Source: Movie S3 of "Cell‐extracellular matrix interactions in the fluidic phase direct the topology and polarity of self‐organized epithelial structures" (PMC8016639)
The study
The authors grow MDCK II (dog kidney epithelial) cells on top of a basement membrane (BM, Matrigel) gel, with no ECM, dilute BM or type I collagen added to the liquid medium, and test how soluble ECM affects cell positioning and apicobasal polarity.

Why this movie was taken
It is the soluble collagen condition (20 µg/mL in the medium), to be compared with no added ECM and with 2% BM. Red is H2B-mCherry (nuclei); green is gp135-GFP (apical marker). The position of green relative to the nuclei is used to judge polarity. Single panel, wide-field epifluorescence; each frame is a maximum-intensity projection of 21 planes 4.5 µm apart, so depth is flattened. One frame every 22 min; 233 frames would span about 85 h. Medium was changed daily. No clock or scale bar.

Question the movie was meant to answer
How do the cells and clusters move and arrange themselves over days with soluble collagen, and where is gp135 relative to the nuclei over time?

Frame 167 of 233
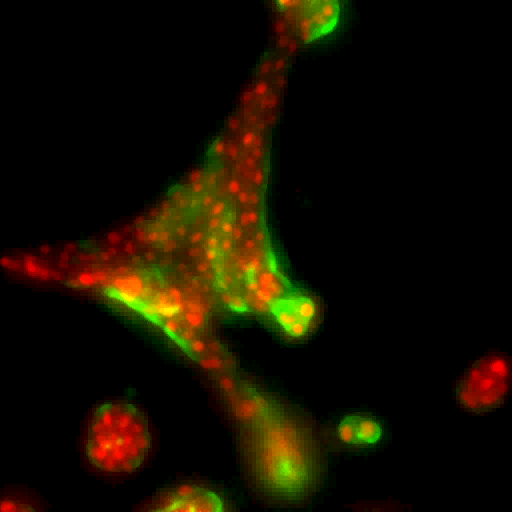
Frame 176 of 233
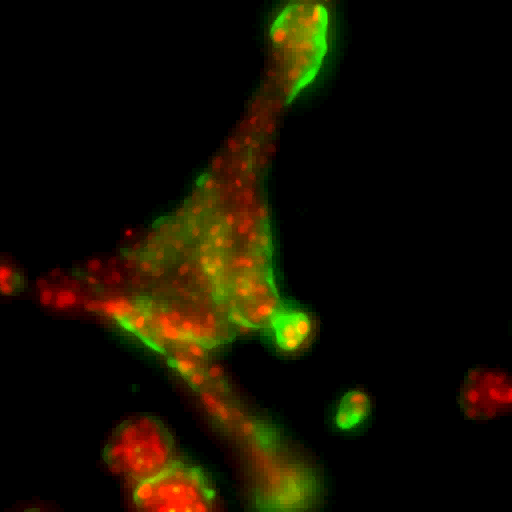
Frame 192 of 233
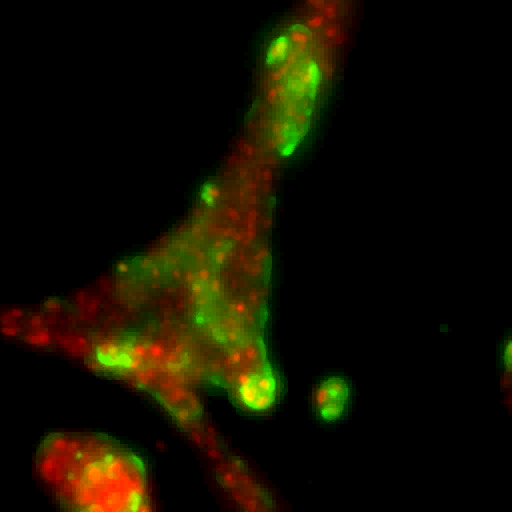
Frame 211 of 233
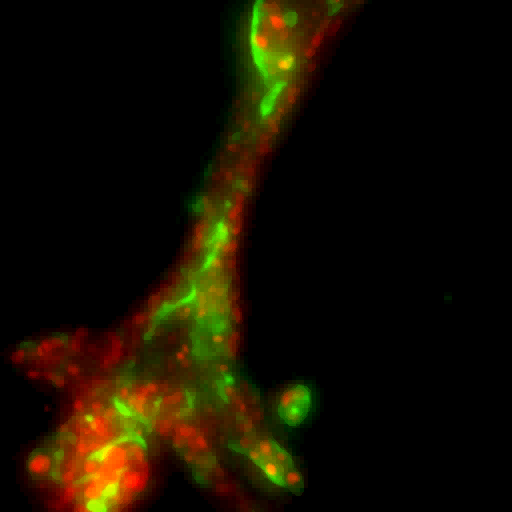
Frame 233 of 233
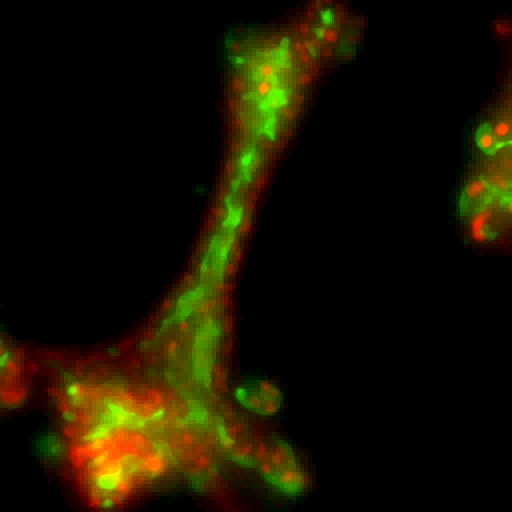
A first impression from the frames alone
The cap's gp135 line crosses from one flank to the other before settling in the middle, so the arm may be rolling about its long axis as well as inverting. Frames: gp135 lines mainly the right outer edge of the cap (173-192), lies over its middle (199), forms a strong line on the left edge (206-211), kinks within about 44 min (213), then becomes central with nuclei outside it (219-233). Established: MDCK clusters often rotate collectively, and small groups here appear to turn. Inference: an outer gp135 stripe on a rolling or twisting cylinder would travel edge-middle-edge-middle in a flattened view. Part of the apparent polarity inversion in the cap could therefore be rotation, or rotation could be how free margins wrap over the apical surface. The notes weigh folding and trafficking but not axial rolling. Against rolling alone, the neck strand also becomes central and stays there.

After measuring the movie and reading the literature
Apical line's sideways jump is mostly two edges
In one kidney-cell tube turning its outer surface inward, the bright surface line that seems to cross from right to left is largely two separate edges; a small local turn of the middle section remains possible, but rolling of the whole arm is not supported.

The decisive test, 3D tracks or cross-sections, cannot be run on a maximum projection, so the question of turning stays open for part of the cap.

The first reader saw the gp135 (apical) line of one cap go from the right edge to the middle, to the left edge and back to the middle, and suggested that the arm rolls. The snapshots are correct. They mostly join two lines. Against an outline from nuclei alone, the upper cap's line is already on the left by about frames 181-187, and the lower cap's goes from right to centre and never reaches the left; only the stretch between shows right, left, centre. The tissue slides along the arm, so I tied rows to a bright nucleus, N3. Above it a left rim is present in 28 of 30 frames (186-215), and below it the right rim moves straight to the centre.

Rolling should pass signal from one flank to the other. In fixed rows the right flank loses gp135 at 4 of 4 levels, with a matching left gain clear at one (mid-cap) and a small one in the neck. Tied to N3, however, the left gains at 3 of 5 levels; the gain is comparable to the loss at N3 itself, but about a third of it just below and under a tenth 30-55 px below. This went against my first reading. Nuclei do not settle it: 15 tracks show no net transverse motion, but N3 and another bright nucleus move left while 3 of 5 dimmer central nuclei move right, and a synthetic control shows slow turning could be missed. A local turn or neighbour exchange at mid-cap is therefore possible; whole-arm rolling is unlikely, since the lower cap and neck become central and stay there.

I first thought both flanks close in sequence. Right loss is general in this arm, but a later left loss is clear at only 1 of 4 levels, so I do not claim it for the tube. Wrapping, trafficking and turning are untested.

The paper shows this arm in Figure 2E and reports turnover from boundary to centre; Figures 1, 3, 4 and 5 add no rotation data. MDCK sheets folding inward from margins are known (PMC4149355), and cells in mammary branches hardly move around the axis (PMC10903482). What is left is a detail of one arm in one movie.

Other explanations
1. Local turning or neighbour exchange of the middle cap (N3 level), about 40%, compatible with two rims. For: left gain with right loss at 3 of 5 N3-tied levels, outward size similar at N3 itself; N3 goes s +0.52 (197) to +0.02 (211), and a bright nucleus goes (299,20) to (254,37), 206-212, and passes the green line, while 3 of 5 dimmer central tracks go right and 2 stay still. Against: no bright-nucleus identity is secure after about 199 (two tracks merged at 209); block-to-block changes correlate weakly (-0.32 to -0.09 at those levels, 20% strip); left gain (0.95) is well below right loss (3.07) below N3.
2. Whole-arm axial rolling, about 10%. Against: 30-55 px below N3 the right loses 2.4 and the left gains 0.2; neck and lower cap become central and stay there; 15 tracks in 196-211 have median transverse speed 0.0025 half-widths/frame, 4 clearly right, 2 clearly left. That test is weak: planted slow turning (0.06 rad/frame) gave spreads near the real ones.
3. gp135 trafficking from outer to inner face, about 25%, not excluded; the central line sharpens from diffuse signal.
4. Pure display, drift or focus artefact, under 5%: the inversion is sustained and is in Figure 2E.

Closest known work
PMC8016639 (opened): the same arm and the same outer-to-central turnover; left as new is only that flanks behave differently, in one arm. PMC4149355 (opened at keyword passages): MDCK sheets under a collagen overlay fold from the periphery and migrate inward to make a lumen, gp135 on the inner face; same idea of enclosure by margins, but a flat sheet between gels and fixed gp135 stain. PMC10903482 (opened at keyword passages): mammary alveoli rotate perpendicular to the branch axis, cells in cylindrical branches hardly move orthogonally; an analogy against arm rolling, but the rounded cap could resemble an alveolus. PMC11609601 (abstract only): endocytosis and re-delivery of apical protein at the MDCK two-cell stage.

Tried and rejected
Red-plus-green outline: the green halo moved the edges and biased nuclear positions; replaced by red-only. Three-nucleus triangle flip test: dropped, identities lost after 199 and merged at 209. Margin lag at 50% of row maximum: a bright right rim hides a weak left one, and its neck left margin went negative at 200-215, as rolling would predict; fixed strips replaced it, still showing a small neck left rise. My first conclusion from fixed rows, no left gain outside one level, was withdrawn after N3-tied strips. Synthetic cylinders: fast turning is recovered, slow turning is not distinguishable with so few central tracks.

